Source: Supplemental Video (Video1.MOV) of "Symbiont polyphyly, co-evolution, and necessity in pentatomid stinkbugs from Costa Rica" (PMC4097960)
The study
The authors collected stinkbugs in a Costa Rican lowland rainforest, identified the bacteria housed in their midgut, and reared one species, Sibaria englemani, in captivity to ask how young insects acquire these bacteria and what happens to development when they are deprived of them.

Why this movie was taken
It is part of the natural history observations of S. englemani just after hatching. It shows a teneral (freshly emerged, not yet hardened) first instar nymph, 5-10 min after emergence, with eggs about 1 mm in diameter. In this species, eyespots and the ruptor ovis (egg burster) become visible in eggs 2-3 days before hatching. The view is a single panel in ordinary light; colours are natural and there is no fluorescent marker. No clock or scale bar is shown, and the frame interval is not stated. The caption mentions no treatment; whether these eggs were manipulated is not stated.

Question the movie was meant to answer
What does a newly hatched nymph do in its first minutes, and how, if at all, does it interact with the eggs around it?

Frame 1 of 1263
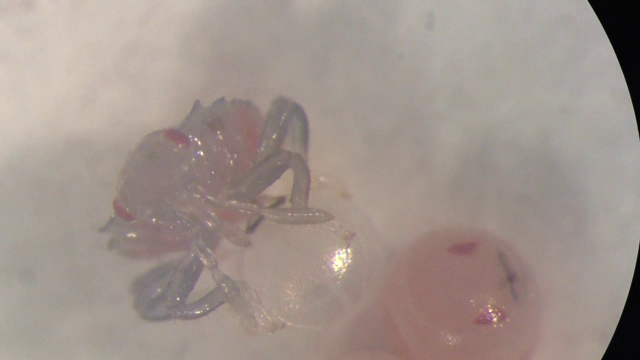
A stinkbug nymph that has just left its egg is starting life with a soft cuticle and, as far as is known for the family, no established gut bacteria. In many pentatomids the mother smears symbionts onto the eggshell surface, and hatchlings swallow them by probing it with the stylets, after which the bacteria colonise crypts of the posterior midgut. The movie asks whether this nymph's first minutes include such contact with eggs.

The nymph is still teneral: its head and appendages are translucent and its legs only lightly darkened, because tanning, which cross-links and darkens cuticle proteins, is incomplete. The compound eyes are already pigmented. It stands with bent legs at a clear, apparently empty eggshell, probably its own, with a foreleg's tarsus resting on it and a club-tipped antenna held over it. Whether the rostrum touches the shell cannot be judged here.

The neighbouring egg still holds a late embryo. Its paired eyespots and the dark egg burster, a sclerotised device that helps force the egg open, show through the chorion, which puts it within about 2–3 days of hatching. It is intact, and the nymph is not touching it, so no interaction with a living egg is yet evident.

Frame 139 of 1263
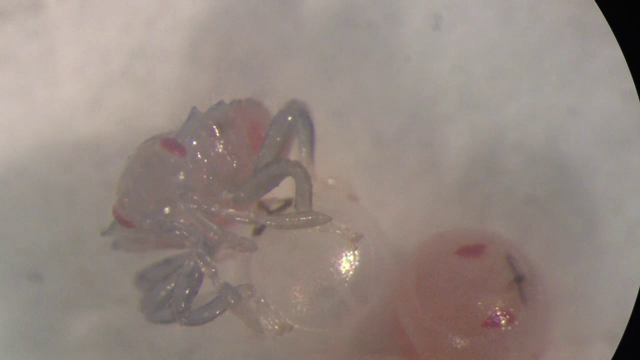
The nymph stays in place at the empty shell, but it is already moving its mouthparts there. A short, pointed appendage lies between its two antennae, one held over the shell and the other across the opposite foreleg. This midline position fits the rostrum. Early in the interval it dips and extends toward the shell, advancing about a tenth of an egg's width beyond the head's own movement, and later swings back toward the spent debris. This could be a first approach to the shell or the stretching of a newly unfolded part; contact and stylets cannot be seen.

The head meanwhile tilts and draws back slightly, and the legs on one side bunch closer, while the clawed feet hold their places on the shell. Such small movements on planted feet fit soft leg cuticle, which is no darker than before.

More of a dark, branched piece beside the legs is exposed. Its colour and shape resemble the egg burster in the neighbouring egg, so it is probably the spent burster, which in pentatomids is shed with the embryonic cuticle at hatching. That would support reading this as a hatched shell. In the neighbouring egg, the eyespots and burster show no hatching movements.

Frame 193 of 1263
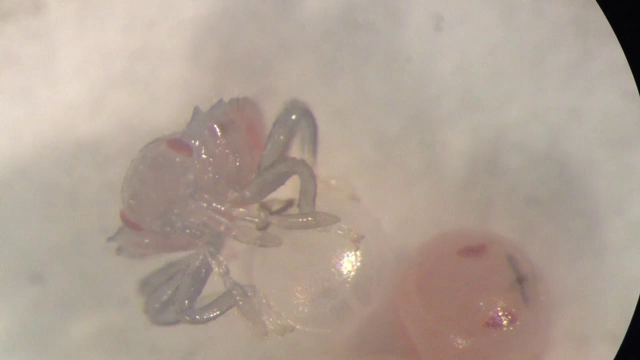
The nymph leans slightly toward the empty shell and extends its presumed rostrum again, so its mouthparts are becoming more active over the shell. The translucent midline appendage first swings until its tip meets the outline of the presumed spent burster. It then slides out past that arm in one short movement, about a tenth of an egg's width, and holds still. It advances farther than the head, so the lean alone does not explain it. The antenna beside it shifts only about as much as the head, the other antenna stays across the opposite foreleg, and the feet stay planted.

The stinkbug rostrum carries touch and chemical receptors near its tip and sheathes the stylets, so the nymph may be testing the shell surface. In other pentatomids, hatchlings probe the maternally coated egg mass to obtain their bacteria (PMC3943947). It could equally be straightening a part that was folded in the egg, and the view cannot separate touching from passing just above. Stylets, feeding and bacterial uptake are not seen.

The neighbouring egg remains untouched, with its embryo's eyespots and burster in place.

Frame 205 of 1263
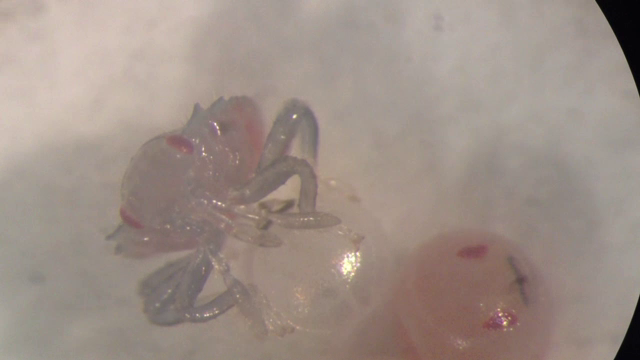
The nymph almost pauses: its presumed rostrum stays extended beside the antenna over the empty shell, the feet remain planted, and the head drifts only a few hundredths of an egg's width. The pause gives no sign of the repeated tapping expected if the rostrum were searching the surface. A tip resting in one place could still be probing, however, and resting after unfolding a soft appendage fits as well. This interval is too short to decide between them.

The slight overall darkening comes from the exposure, so it is not evidence of tanning. No stylets or feeding can be seen, and the embryo in the neighbouring egg, which the nymph is still not touching, shows no hatching movement.

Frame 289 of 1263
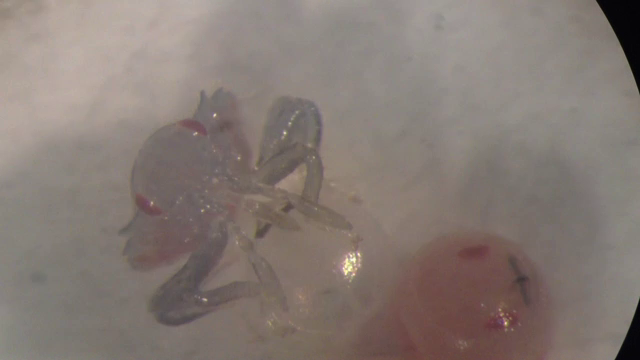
The nymph reorients over the empty shell by rocking its body on planted legs. The head drifts slowly from the start of the interval and keeps turning, the pale appendages sweep across the shell with it, and the lower legs open into a wider bend. The forelegs' feet hold their places, so this is mostly trunk and leg-joint movement, within reach of a soft-cuticled animal.

The new angle makes the mouthpart reading firmer: the presumed rostrum lies near the midline between the eyes, flanked by two pale, segmented antennae. It passes over the presumed spent burster, which stays nearly in place, and its tip travels about as far as the head. A tip lodged in the shell should have lagged, so it was probably not anchored during this move. Brief or sliding contact remains possible, but stylets and feeding cannot be resolved, and the nymph may simply be stretching.

The neighbouring embryo is unchanged and untouched.

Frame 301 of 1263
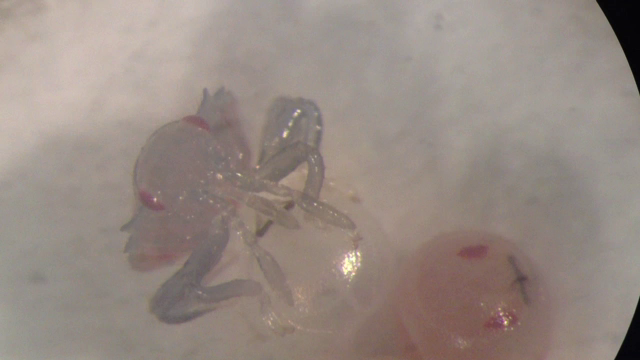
The nymph keeps shifting its weight over the empty shell, now in one slow, small tilt of the head. Both eyes drift gradually the same way, slightly toward the shell and toward the foreleg beside it, while the legs stay planted. The antenna on the other side swings a short distance with the head. Such slow, low-amplitude movement fits an animal adjusting its posture on soft limbs better than one searching a surface, which would probably sweep or tap its antennae more.

The presumed rostrum behaves a little differently: its tip barely moves beside the spent burster as the head shifts. That could mean the tip is resting on the shell or its debris, which would be needed for probing, but the difference is small, and a jointed rostrum held free could flex the same way. Stylet use and feeding remain unshown.

The neighbouring embryo is untouched, with no hatching movement.

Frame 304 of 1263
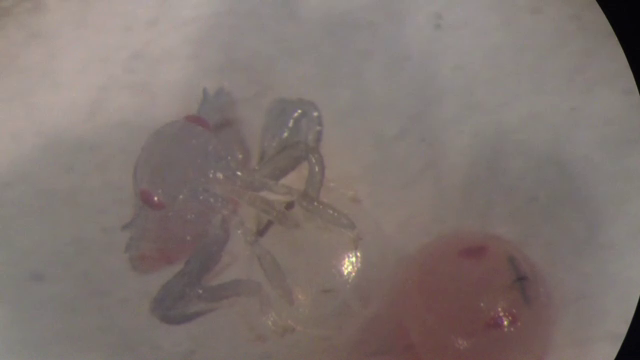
The nymph holds its posture over these three frames. Its head, planted legs, antennae and presumed rostrum all keep their positions, so the slow tilt described before has stopped or is too slow to register over so short an interval. This stillness does not help decide whether the rostrum tip is resting on the shell: with the head no longer moving, a tip in contact and a tip held free would look the same.

The head looks greyer and the neighbouring egg redder, but the whole scene darkened together, so this is an exposure change. It shows neither tanning, which takes far longer than a few frames of video, nor pigment change in the embryo. The embryo's eyespots and burster stay in place inside the intact egg, which the nymph is still not touching.

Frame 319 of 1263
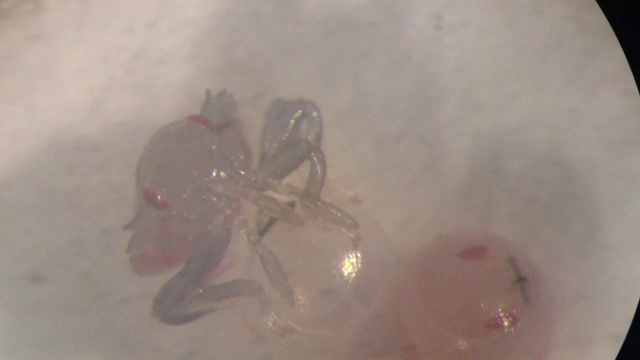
The nymph makes one more slight weight shift toward the empty shell, then rests. Both eyes and the front of the body move together by a small step soon after the previous pause, and the head then holds its new position. The feet and the antennal tips stay put, so the movement probably comes from flexing at the soft leg and body joints. Short adjustments separated by rests fit a teneral insect settling its weight better than sustained searching of the surface.

The presumed rostrum again shows little tip movement as the head advances. That is compatible with a tip resting on the shell, but the antennal tips also stay nearly still, so it is weak evidence for probing. Neither stylet insertion nor feeding can be seen.

The paler look of the nymph and egg is an exposure change, not a change in pigment. The neighbouring embryo's eyespots and burster stay in place, and its egg remains untouched.

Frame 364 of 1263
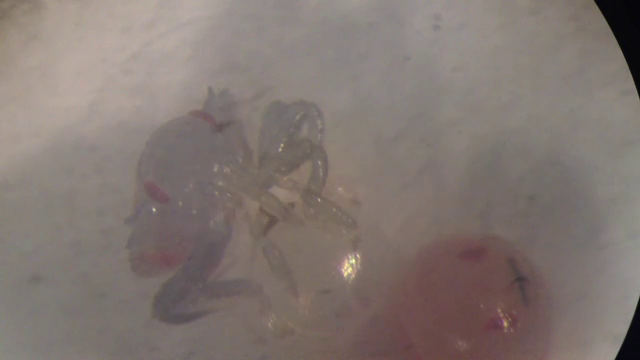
The nymph holds almost still for most of this interval, then rolls its head and front of the body slightly on planted legs. Late on, both eyes shift a little away from the lower foreleg and show more of their length, and the bright reflections on the head change place. This suggests the head is turning about its long axis as well as tilting. The lower antenna swings a short way with it. Rest followed by a small roll again fits a soft-bodied insect adjusting its posture, probably by flexing its leg and neck joints.

The presumed rostrum stays over the shell and its tip shifts little. Beside it, the presumed spent burster shows a broader, browner face than before. The appendages may have nudged it, or the moving antenna may simply have uncovered it, so this does not establish probing or feeding.

The neighbouring embryo's eyespots and burster hold their arrangement, and its egg remains untouched; the general darkening is exposure, not tanning.

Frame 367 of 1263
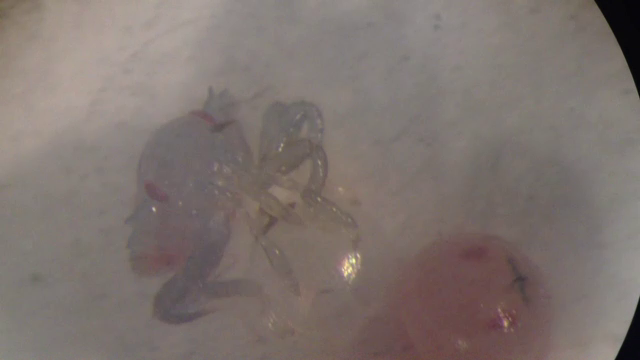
The nymph rests over these three frames, holding the posture it reached after its last small roll. Both eyes, the planted legs, the antennae and the presumed rostrum keep their positions, and so does the presumed spent burster beside them. The roll has therefore stopped, or is too slow to register over so short an interval. A pause this brief cannot separate a tip resting on the shell from one held free, so the evidence for probing is no stronger or weaker.

The embryo in the neighbouring egg is also still: its burster keeps the same angle and its distance from the visible eyespot. The burster's slightly crisper outline comes with a change in image sharpness, so it does not show the burster pressing toward the chorion or darkening. The nymph has still not touched this egg.

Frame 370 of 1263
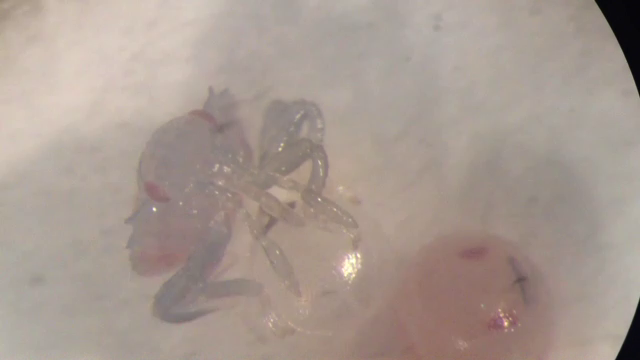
The nymph is still resting at the empty shell. Both eyes, the bent legs, the antennae and the presumed rostrum keep their positions over these three frames, so the last roll has not resumed. The pause now spans two very short intervals in a row, which fits a soft-bodied hatchling that adjusts its posture in brief steps and rests between them. A motionless rostrum could still be either touching the shell or held just above it, so this stillness says nothing new about probing or uptake of bacteria.

The whole scene brightened through exposure, so the paler head, legs and egg do not mean that cuticle or embryonic pigment has changed. In the neighbouring egg, the burster and the visible eyespot keep their spacing and angle, so the embryo shows no hatching movement, and the nymph has not touched that egg.

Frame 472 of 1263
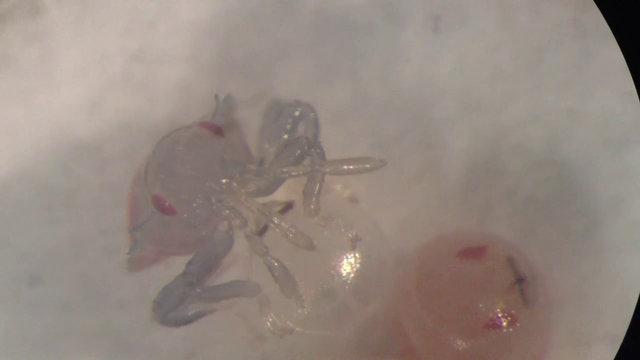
The nymph ends its rest by moving its head appendages independently. After holding still for about half the interval, it lifts one antenna off the shell, slowly at first, then swings it outward across the foreleg and clear of the shell. The head shifts toward the shell as the swing ends, while the legs stay planted. The other antenna moves only a little, so muscles of the first antenna probably drive its swing. This could be the start of active sensing or the stretching of a newly unfolded appendage.

The swing uncovers the end of the foreleg, whose translucent tarsus runs on across the shell to claws that keep their grip, so the nymph is still standing on the shell. The presumed rostrum holds its tip nearly in place during the rest. It then pivots toward the other antenna shortly before the outward swing, and its tip shifts, uncovering two arms of the presumed spent burster. A resting contact with the shell during the pause is therefore plausible, but any contact was not permanent, and no stylets are seen.

The neighbouring egg remains untouched, its embryo unchanged.

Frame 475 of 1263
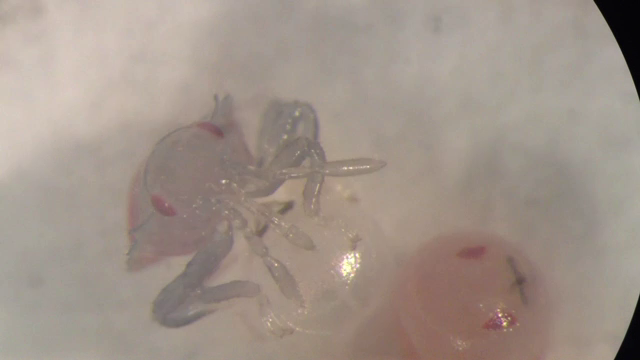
The nymph holds the posture it reached after swinging its antenna outward. That antenna stays extended across the foreleg and clear of the shell, while the eyes, planted legs, other antenna and presumed rostrum show no movement beyond the scene's small jitter. The swing has therefore stopped, or is too slow to register over three frames. The antenna shows no immediate return or tapping, which fits a stretch of a newly unfolded appendage. However, the pause is too short to exclude active sensing, and a still antenna can still detect odours.

The presumed rostrum keeps its place beside the two exposed arms of the presumed spent burster, so the evidence for probing is unchanged. In the neighbouring egg, the eyespots and burster keep their spacing, showing no hatching movement, and the nymph has not touched this egg.

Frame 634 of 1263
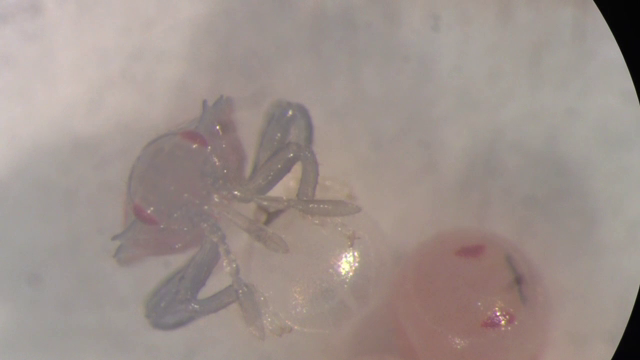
The nymph shifts both antennae together as it draws back from the empty shell. The outstretched antenna lifts briefly, then swings back over the shell, while the other sweeps off it and across the opposite foreleg. Because both turn the same way, head rotation may contribute, but they swing much farther than the head shifts, so their own basal muscles probably act too. The return shows that the outward stretch was not just a one-way unfolding and modestly favours active sensing, although neither antenna taps repeatedly.

The head retreats in two stages on planted legs: a clear step during the swing, then a slower withdrawal late in the interval. The presumed rostrum travels back with it both times. A tip lodged in the shell should have lagged behind, so sustained stylet insertion during this retreat is unlikely; brief or sliding contact remains possible.

The neighbouring egg remains untouched, and its embryo's burster and eyespots keep their arrangement.

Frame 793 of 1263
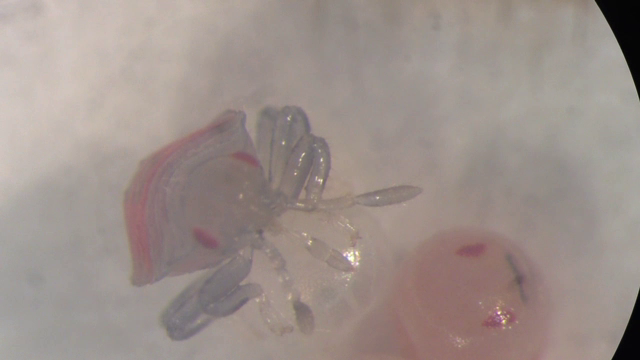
The nymph pitches forward over the empty shell, its largest posture change so far. A small forward shift comes first, then the antenna nearer the foreleg swings outward and partly returns. After that the whole body tips head-down, faster late in the interval. The eyes advance while the foreleg's foot stays planted, so bending leg joints probably carry the trunk. The tilt brings the banded thorax and a reddish margin, probably abdomen, into view; the pigment was probably there before but hidden.

The presumed rostrum travels across the shell about as far as the head, so its tip was not anchored during this move. Bowing could still be lowering the mouthparts toward the shell for probing, but simple repositioning fits too, and no stylets can be seen. The head now covers most of the presumed spent burster.

The outstretched antenna points beyond the shell but touches no egg, and the neighbouring embryo is unchanged. The other antenna's tip looks shorter and darker, probably because it has turned downward rather than tanned.

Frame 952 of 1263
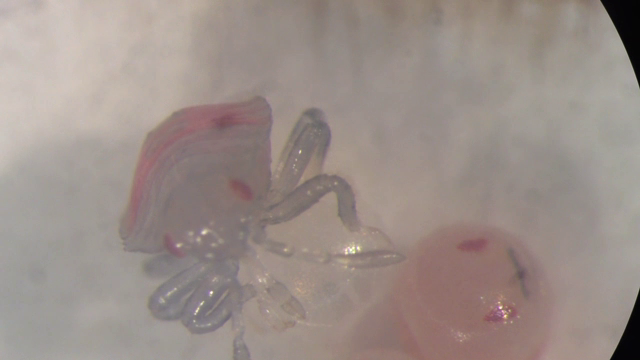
The nymph takes its first clear step, then turns its body over the empty shell. Early on, the folded foreleg opens and sets its foot down near the shell's far rim. That foot then stays roughly in place while the head and trunk rotate gradually and the opposite legs bunch up beside the head. Its still-soft legs can therefore reposition and probably help pivot the body, so softness alone does not explain the earlier standing still.

The antenna beside this foreleg sweeps back across the shell, while the other reaches away from it. Late in the turn, the first extends until its tip meets the outline of the neighbouring egg. This is the closest approach to a living egg so far and could be sensory inspection, but a tip held above the egg would look the same.

The presumed rostrum slides across the shell with the head, so it is not anchored there; brief probing remains possible. The neighbouring embryo shows no hatching movement.

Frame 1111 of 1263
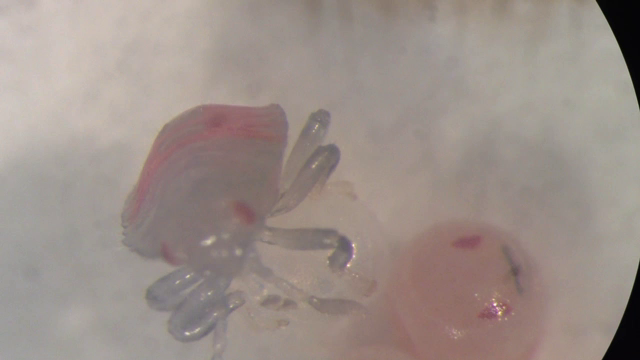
The nymph now holds its presumed rostrum tip almost fixed on or just above the empty shell while its head moves, the strongest sign so far that it may be probing. The appendage stays traceable from the head to a pointed, banded tip beside the opposite foreleg's foot. The head creeps forward and sways by about a tenth of an egg's width, yet the tip keeps its place within a few hundredths, so the rostrum must flex or pivot at its joints. A tip resting on the shell explains this most simply. Contact, stylets and uptake of bacteria still cannot be resolved, and this shell is the empty one, not the living egg.

Meanwhile one antenna samples the gap beside the neighbouring egg. Its tip draws back, reaches the egg's outline, withdraws, returns, and ends pulled back over the shell. These reversals exceed the head's movement, so antennal muscles probably contribute and active sensing is favoured, though the tip could be passing above the egg.

Late in the interval the nymph takes a second step: the foreleg lifts from near the far rim and sets down closer to the antenna, without reaching the egg. The neighbouring embryo's burster and eyespots keep their arrangement.

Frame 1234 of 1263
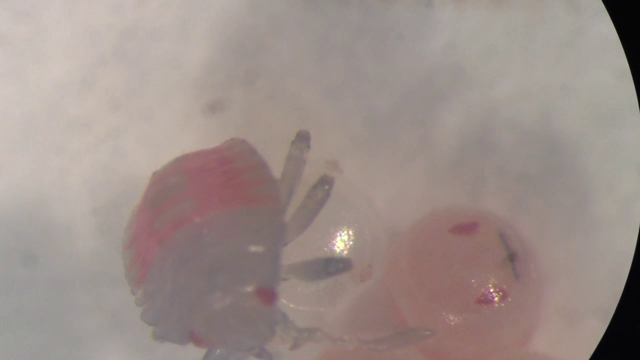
The nymph is now moving off its mostly stationary stance, carrying its body forward past the empty shell toward the adjoining eggs. The opposite foreleg first unfolds and reaches ahead. The head then creeps forward before a faster surge, slowing late, and the eyes move by more than half an egg's width. The visible leg joints shift less than the head, so the trunk is probably swinging over feet that remain planted, with steps I cannot fully follow. The head also tips down, bringing the patterned abdomen into view and confirming the reddish margin as abdomen.

The presumed rostrum at first keeps its tip in place on or just above the shell as the head advances. It then shifts abruptly and moves on with the head, so the possible contact ends as the nymph begins to travel. Late in the surge the head hides it. This fits probing that is broken off, or a rostrum merely resting on the shell; stylets and bacterial uptake remain unshown.

The near antenna reaches the neighbouring egg's outline, withdraws, folds, then extends farther across its edge than before. Such repeated reaching during travel favours sensory exploration, though it may still be above the chorion. The embryo's eyespots and burster keep their arrangement.

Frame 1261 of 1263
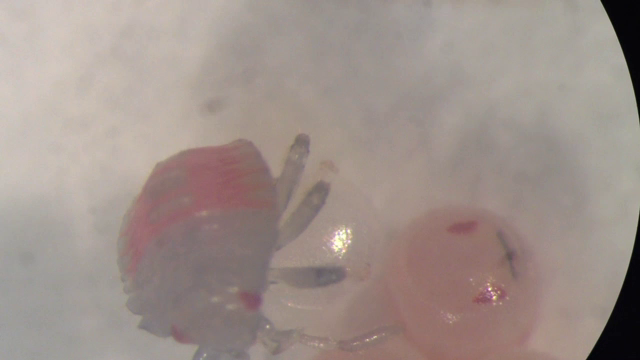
The nymph halts its forward surge and turns its head away from the neighbouring egg, withdrawing the antenna it had extended across that egg's outline. The antenna moves first: it lifts and draws back while the head is still nearly stationary, so its own muscles probably begin the withdrawal. The head and thorax then swing away together in a brief turn, while the end of the abdomen shifts slightly the other way. The visible leg joints move less, so the body is probably pivoting over planted feet.

Reach followed by withdrawal again fits antennal sensing, but turning away weakens my suggestion that the antenna was guiding the nymph toward this egg. The antennal tip ends at or near the egg's edge, with contact still unproven. The mouthparts remain hidden, so almost to its end the movie supports exploration near eggs without demonstrating probing or bacterial uptake. The neighbouring embryo's burster and eyespots hold their arrangement, with no hatching movement.

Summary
A newly hatched stinkbug must harden its cuticle, gain control of its limbs and, in many pentatomids, swallow maternal bacteria from eggshell surfaces (PMC7728854). With no clock, times here are frame numbers. From frame 1 to about 634, the teneral nymph stood with its forefeet on an apparently empty shell, probably its own. It made small tilts and rolls on planted legs, separated by rests, and swung its antennae by 472. Its midline rostrum, as I read it, extended over the shell and the presumed spent egg burster within the first 25 frames and again by 193. The tip then alternated between moving with the head (205–289, 475–793) and staying nearly fixed while the head shifted (about 313–400, and most clearly about 946–1147). The nymph pitched forward by 793, stepped and turned by 952, and repeatedly reached one antenna toward the neighbouring egg by 1111. Its rostrum tip moved away near 1150; it surged past the shell by 1234, then turned its head away by 1261. Tanning did not visibly progress; exposure changes could hide slight darkening. The neighbouring embryo's eyespots and burster kept their arrangement throughout.

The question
The movie answers this partly. The nymph lingers on an empty shell (1–634), then moves its antennae more, bows, steps and pivots (793–1261). Its main interaction is with that empty shell: the rostrum lies over it for most of the movie, and the tip stays put for about 200 frames (946–1147) while the head moves about a tenth of an egg's width. This fits a tip resting on the shell, and probing is plausible, as in other pentatomids whose hatchlings probe the egg mass for symbionts (PMC3943947). No stylet insertion or feeding can be resolved, so bacterial acquisition is neither shown nor excluded. Its interaction with the unhatched egg is less certain. The antenna repeatedly reaches that egg's outline and withdraws (952–1261), probably as sensory exploration, but a single view cannot distinguish touching from passing above the chorion.

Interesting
1. Red pigment is already strong in the eyes and abdomen while the cuticle remains pale. In the companion movie, nymphs with much darker cuticle have the same red parts, so red colour may be made in the embryo, independently of tanning. I am confident of the difference, not its cause. Pigment chemistry and sections of late embryos and hatchlings could test this.

2. The legs are greyer than the translucent head from frame 1 onward, and the paler nymphs in the companion movie also have legs darker than their heads. Legs may tan first, giving early support for standing, but thickness or lighting could contribute; I am moderately unsure. Fixed-exposure time-lapse and stiffness measurements of each part would help.

3. The neighbouring embryo shows no hatching movement despite a moving nymph beside it. In the subsocial shield bug Parastrachia japonensis, intermittent maternal vibration synchronises hatching, but continuous artificial vibration does not (PMC3909307). A sibling's movements may therefore be the wrong cue, or this embryo may be too young. My confidence is low, because this is one egg with no control. Filming whole clutches of known age, with and without hatchlings or applied vibration, would test for hatching cues between siblings.

